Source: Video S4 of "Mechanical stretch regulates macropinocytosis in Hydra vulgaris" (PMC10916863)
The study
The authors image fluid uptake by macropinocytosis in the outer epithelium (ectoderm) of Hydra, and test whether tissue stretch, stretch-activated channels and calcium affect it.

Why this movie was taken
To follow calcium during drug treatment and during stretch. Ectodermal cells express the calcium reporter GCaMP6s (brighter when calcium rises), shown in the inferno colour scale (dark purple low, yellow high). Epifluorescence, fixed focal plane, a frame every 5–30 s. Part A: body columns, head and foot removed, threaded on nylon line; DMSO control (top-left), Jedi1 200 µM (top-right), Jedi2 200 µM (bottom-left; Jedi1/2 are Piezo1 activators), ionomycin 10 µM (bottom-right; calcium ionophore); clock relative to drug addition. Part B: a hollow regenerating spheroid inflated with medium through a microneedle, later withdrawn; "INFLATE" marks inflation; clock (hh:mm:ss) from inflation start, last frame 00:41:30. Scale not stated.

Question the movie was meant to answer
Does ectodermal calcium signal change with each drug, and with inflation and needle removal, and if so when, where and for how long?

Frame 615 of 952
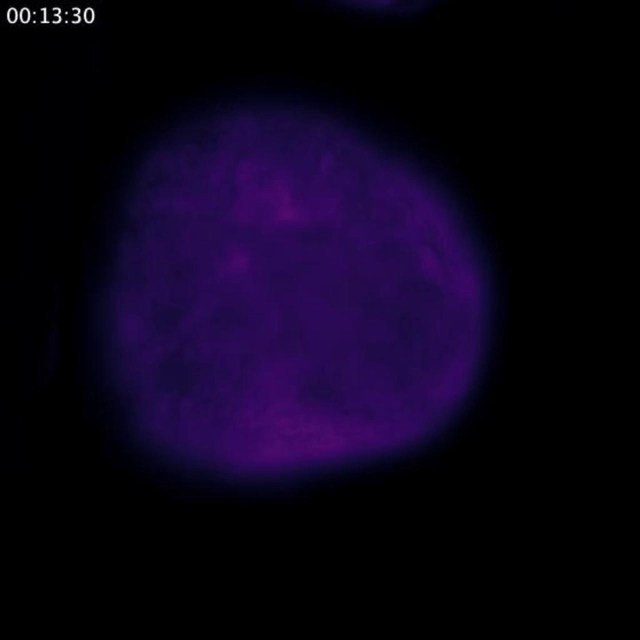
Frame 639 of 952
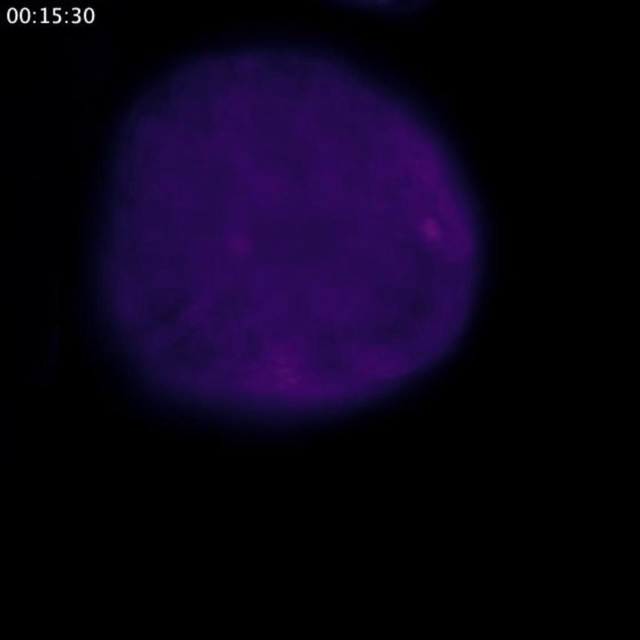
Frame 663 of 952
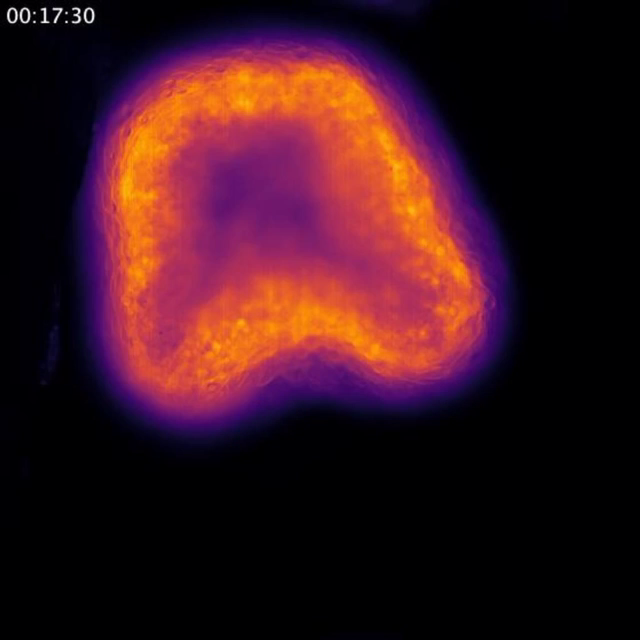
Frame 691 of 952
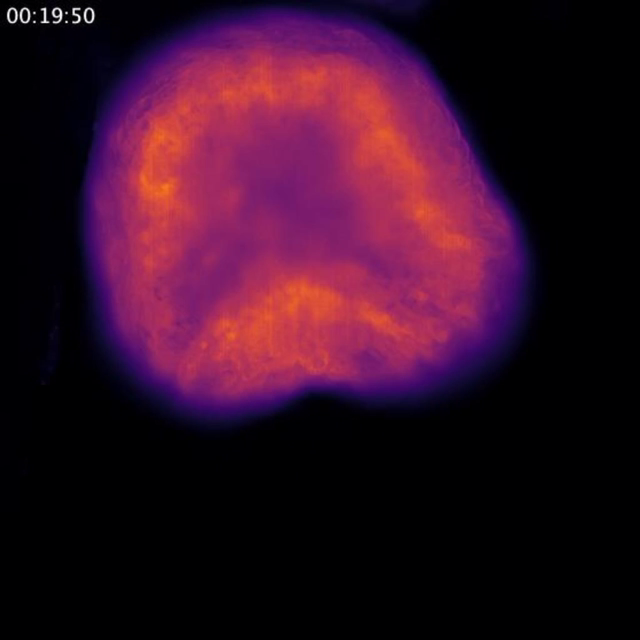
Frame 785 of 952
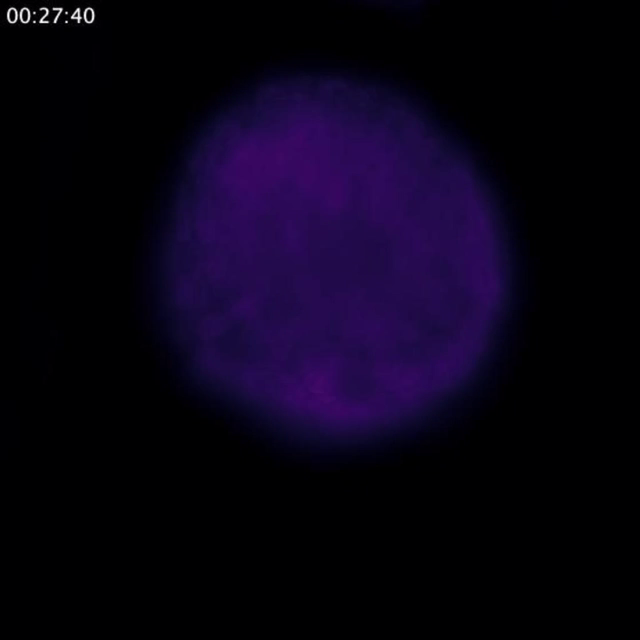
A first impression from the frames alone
Pulses grow, end in one prolonged burst, and are followed by almost eight silent minutes. Pulses at 13:40, 15:50 and 17:30 each peak higher than the last. The fourth, at 19:20–19:50, stops growing in height but lasts much longer. No sheet-wide rise then occurs until 27:50, although three or four were due. A ramp, then a plateau, then silence looks like facilitation followed by long refractoriness, for example calcium-store loading and depletion, or a pacemaker shut off by its own burst. It begins about 11 minutes after inflation, so delayed adaptation to stretch is another possibility. This is one spheroid and one ramp.

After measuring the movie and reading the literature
Growing calcium pulses, then an eight-minute pause
After being inflated, one ball of Hydra tissue gave four calcium pulses of growing total size and then none for about eight minutes, a pattern that most likely reflects ordinary irregular bursts of muscle contraction, though one movie cannot show the cause.

What cannot be tested comes first. This is one spheroid, nine pulses, eight intervals and one ramp. There is no mock calcium movie, no faster recording, and no block of stores, gap junctions or nerves. The cause is therefore untested.

The observation itself is confirmed. Pulses begin at 13:40, 15:40, 17:20 and 19:20 with heights 20, 52, 99 and 96 index units, and integrated size grows throughout (528 to 4289). The fourth is about 40 s wide against 20 s for the first three. No sheet-wide pulse follows until 27:50. Between 21.3 and 27.3 min the mean never steps up more than 0.07 units, while the same measure finds steps of 17-63 at all nine pulses. Clipping is negligible at the pulses.

Facilitation with refractoriness is not supported. Neither height (rho -0.30) nor integral (-0.19) predicts the next interval; duration is weakly positive (0.44, p 0.28), resting on one pulse. Without the fourth event the integral relation is -0.79. Pulse 3 was large, yet another came in two minutes. The largest pulse before the longest gap is one coincidence.

My preferred reading, about 68%, is contraction bursting under-sampled at 10 s. Ectodermal calcium in whole Hydra usually comes in bursts (PMC7452734). Six of nine events fit one copy of the late pulse. The other three need several successive copies: residuals 0.04-0.07 against 0.20-0.52 for one scaled copy. That model has more freedom, and larger or longer pulses are not excluded. Against it, pulses 3 and 4 leave a residue of 7-9 units after 80 s and decay slightly slower than late pulses.

The pause is ordinary in length for intact polyps, whose contractions average 7.3 min apart with a mode near 3 min (PMC5698334). But the other seven intervals here are only 1.7-3.3 min, so it does stand out within this record.

Adaptation to inflation is weakened by Figure 4D: the mock mean also has large transients at about 10-17 min, then mostly small ones. The inflated mean lacks the 15-20 min transients this spheroid should contribute; I could not resolve that. Figure 3 and Figure S4 hold no spheroid calcium. The authors mention oscillatory waves in review; no passage read describes ramp or pause.

One alternative survives: pulses start from a low baseline in eight of nine cases, and both long silences coincide with a slowly falling raised mean. The fourth pulse, from 43.6, breaks it. What remains new is one unreplicated sequence, probably a case of known bursting.

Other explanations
1. Facilitation followed by refractoriness or store depletion, about 12%. Needed tests (larger sample; store-pump, gap-junction and nerve tests) cannot be run. The runnable test came out against it: over 8 intervals, integrated size against next interval rho -0.19 (p 0.65), height -0.30 (p 0.47); the sign is positive only for duration, 0.44 (p 0.28), driven by the one 40-s pulse. Without the fourth event, integral gives -0.79. Pulse 3, over five times a single, was followed in 2 min. FOR: the largest integrated pulse precedes the longest gap (1 in 8 by chance); a larger needle response precedes about 10 min without a sheet-wide pulse.
2. Slow recovery of baseline calcium, tone or shape gates the next pulse, about 12%. FOR: both silences (2 of 2) coincide with a raised mean falling to 33-35; 8 of 9 pulses start from 32.6-35.0. AGAINST: the fourth starts from 43.6 (1 of 9); shape and focus change together.
3. Delayed adaptation to inflation, about 5%. AGAINST: the mock mean (n=3) also has large transients at about 10, 15 and 17 min and then mostly small ones. Individual mock spheroids are not shown.
4. Focus, clipping or splicing artefact, under 2%: pulses are tissue-wide, essentially unclipped, and the three large ones deform the spheroid.

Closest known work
Nearest: PMC7452734 (passages opened): ectodermal GCaMP6s in whole Hydra; synchronous whole-muscle calcium transients that usually appear as contraction bursts. Same: reporter, layer, tissue-wide pulses. Differs: intact mounted animals, no inflation, no size-interval relation in passages read. What is left as new: only this one sequence, four growing events then a pause, in one inflated spheroid.
PMC5698334 (passages opened): intact Hydra, mean contraction interval 7.32 min, mode about 3 min, 75% within 10 min. Same: both interval scales. Differs: behaviour, no calcium.
PMC11925399 (passages opened): regenerating fragments; excitable epithelium cited to Agam and Braun 2023 and Braun and Ori 2019 (not found in my searches, not read); rapid stretching events separated by longer intervals. No ramp or pause in the passages read.
PMC8664257 (three keywords only): osmotic spheroid oscillations; no calcium passage found.
PMC11452936 (passages opened): the neuronal contraction-burst circuit resynchronises during foot regeneration. Different tissue.

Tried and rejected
Size against next interval (8 intervals): no relation for height, integral or duration. Previous interval against next size: rho -0.65, p 0.08, not relied on. Missed pulses in the gap: none. My first kernel fit of pulse 2 was poor (residual 0.83) because its window overlapped pulse 3; refitted with shorter windows and leave-one-out templates it is 0.04. Matching the movie to Figure 4D by clock shift or scaling was judged by reasoning, not fitted: no convincing match. Part A (30-s display steps): no comparable pulse series seen in the one DMSO column after it settles, but different tissue and sampling. S3B motion: irregular, possibly re-centred, weak evidence.

